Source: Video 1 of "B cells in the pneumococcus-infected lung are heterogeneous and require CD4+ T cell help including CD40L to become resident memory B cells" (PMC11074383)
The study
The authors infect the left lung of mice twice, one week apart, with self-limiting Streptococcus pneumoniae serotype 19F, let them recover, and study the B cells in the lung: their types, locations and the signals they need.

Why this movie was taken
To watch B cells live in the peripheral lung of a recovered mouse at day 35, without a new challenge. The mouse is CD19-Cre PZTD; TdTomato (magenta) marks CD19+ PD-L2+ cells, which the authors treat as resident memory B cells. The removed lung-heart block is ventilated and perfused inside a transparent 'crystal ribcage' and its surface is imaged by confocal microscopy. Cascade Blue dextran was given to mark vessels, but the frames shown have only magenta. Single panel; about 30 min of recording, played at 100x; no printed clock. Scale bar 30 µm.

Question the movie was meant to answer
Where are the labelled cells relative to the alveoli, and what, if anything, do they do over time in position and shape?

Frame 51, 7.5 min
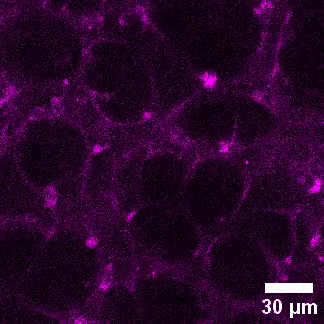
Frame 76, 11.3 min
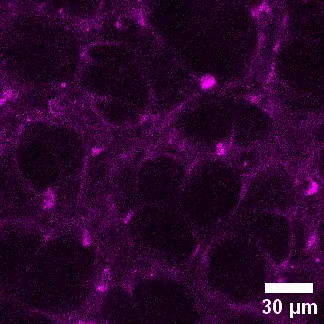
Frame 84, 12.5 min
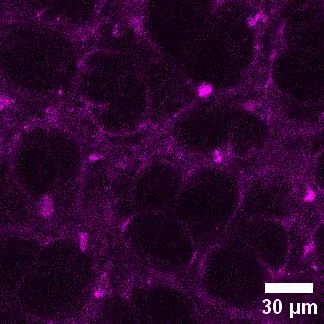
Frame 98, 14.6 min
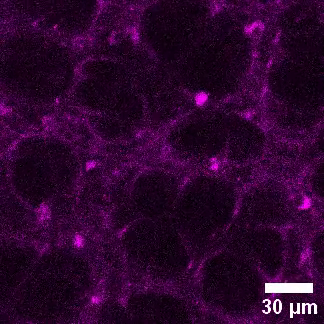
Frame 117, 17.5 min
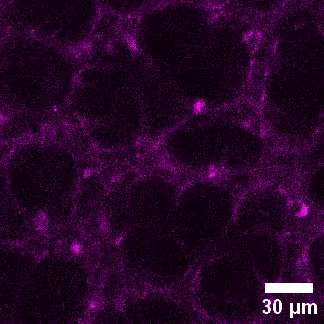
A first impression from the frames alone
The crawler's fastest phase coincides with the lung sliding past it: active crawling, or a cell held by a layer that does not slide?. Seen: from about 11.3 to 13.6 min the neighbouring cells and walls shift by roughly 6-7 µm. In the fixed camera frame this cell barely moves along the slide direction and moves only about 4 µm sideways. By eye, most of its apparent 3 µm/min along the slide axis is therefore tissue leaving while the cell stays put. From about 14 min it rides with the tissue. Its long axis lies near the slide direction, and its rear shortens at the end. Inference: the cell may be actively crawling, as the notes say. Alternatively it may be tethered to a slower layer (pleura, ribcage face, another depth), be sheared, and then recoil. Much of its elongation (7.5-10.3 min) came before the large slide, which favours active motility, but the later fast phase is ambiguous.

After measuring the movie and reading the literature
Lung memory B cell crawls while tissue slides
One labelled memory B cell that seems to stay put while the lung slides past it is very probably crawling about one to two cell widths through the tissue, because it stretches and moves while the tissue is nearly still and later rides larger slides without slipping.

What cannot be settled here: the movie is a single plane with no inhibitor, so the cell's depth and the source of its force are untested. Everything below concerns one cell.

The first reader noticed that a labelled B cell at the lower-left alveolus has its fastest phase just when the lung slides, and asked whether it crawls or is held while tissue leaves. The observation is right, and the ambiguity can mostly be resolved.

I tracked the cell and, with the cell masked out, the tissue touching it. From 11.3 to 14.0 min the tissue slid 8.0 µm. The cell went 1.6 µm along the slide and 3.9 µm across it, so relative to the walls it moved 7.5 µm. None of 36 other spots moved more than 2.2 µm.

A cell held by a still layer should be stretched by the slide and should ignore the tissue's speed. This cell grew 2.4 µm longer while the tissue moved 0.45 µm, then only 0.9 µm while it slid 4.9 µm. Its front led before the slide, and its rear closed up in the pause. Its camera speed followed the tissue with a slope of 0.89 (interval 0.31-1.34), whereas synthetic held cells gave about 0 and synthetic carried cells 0.6-1.0. It rode a jolt before, and 22 µm of slide afterwards, almost without slip. The fastest phase came as the slide faded, so the standstill is a cancellation of two motions.

Some measurements pull the other way. The front edge is nearly camera-still for two minutes. Relative speed jumps at the slide's peak. Slopes in wider windows are lower. In single still intervals 1-3 of 36 noisy controls moved as far as the crawler, and the cell alone brightened by 30%, as a depth change might give. I therefore put active crawling at 85%, with a small drag and some motion in depth not excluded.

Video 2 has one probable second case, about 10 µm and downstream, with weak registration. Of five top candidates inspected in challenged lungs none was a clear crawler, which does not prove absence.

The source paper calls these cells largely stationary, with extensions and retractions; Figure 9F shows this cell unmarked. Slow, short-range movement and probing by resting alveolar memory B cells is published after influenza (PMC9044924). What remains is one further case, and a practical caution: crawling against tissue slide can look like immobility unless the tissue is registered locally.

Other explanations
HELD BY A NON-SLIDING LAYER, SHEARED, THEN RECOILING: about 5% as main cause, about 15% as a small contribution at f77-80. For: camera-still front edge; rear snaps up as the slide pauses. Against: stretching precedes the slide and nearly stops during it, 3.9 µm sideways motion, slope near 0.9 where held spike-ins give about 0, and riding of larger slides before and after. It would need to attach at about 11.3 min and release at about 14 min.
DEPTH DRIFT THROUGH A TILTED RIGID CELL, or motion partly in depth: about 8%. For: the cell alone brightens 30%; single plane. Against: nearby texture stays correlated (r about 0.96), 0 of 36 controls shift similarly, and the cell regains its first size about 12 µm away, some two diameters.
REGISTRATION ERROR OR STRAIN: about 1%. Two patch sizes agree within about 0.5 px.
TWO CELLS, one fading and one appearing: about 1%. Kymograph and montage are continuous.
CRAWLING INSIDE A CAPILLARY: not excluded; it changes the location, not the motility.

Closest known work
PMC9044924 (opened by passages), Immunity 2022: two-photon imaging of influenza lung explants. Resting alveolar memory B cells 'migrate slowly, displace over short distances, and often display a probing behavior of a nearby alveoli'; speeds double within 24 h of rechallenge. Same: cell type, alveolar site, slow short moves, probing. Differs: influenza, not pneumococcus; explants, not a ventilated perfused whole lung; the passages read do not separate tissue slide from crawling. Left as new: one cell in the pneumococcal, ventilated lung, with crawling separated from tissue slide.
PMC11074383 (source, opened by passages): probing reported, translocation not.
PMC11266057 (not opened, abstract only): crystal ribcage mechanics.
PMC6513871 (not opened, abstract only): intravital eosinophil crawling, including lung.

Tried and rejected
Search of all four movies for movers: 14 top windows checked with montages outside the crawler's own, of which 13 belong to other spots or structures. Rejected as tracker hops: Video 1 f145 and f181, Video 2 f109 and f163, Video 4 f136 and f28. Wall structures: Video 3 f190, Video 4 f271. Faint, undecided: Video 3 f28. Shape or brightness changes in place: Video 1 f1 (two windows), Video 1 f19 (the cell the paper arrows), Video 2 f37. Video 1 f19 at y245 is the crawler itself (net 4.8 µm but r 0.82, so not relied on). A 3-4 µm speck in Video 2 moved about 5-7 µm (f91 and f181 windows) and is too small to call a cell. Slope over f64-91 (0.58) mixes phases. Whole-field registration was a check only. The dextran image is one still, so the path relative to capillaries could not be measured.

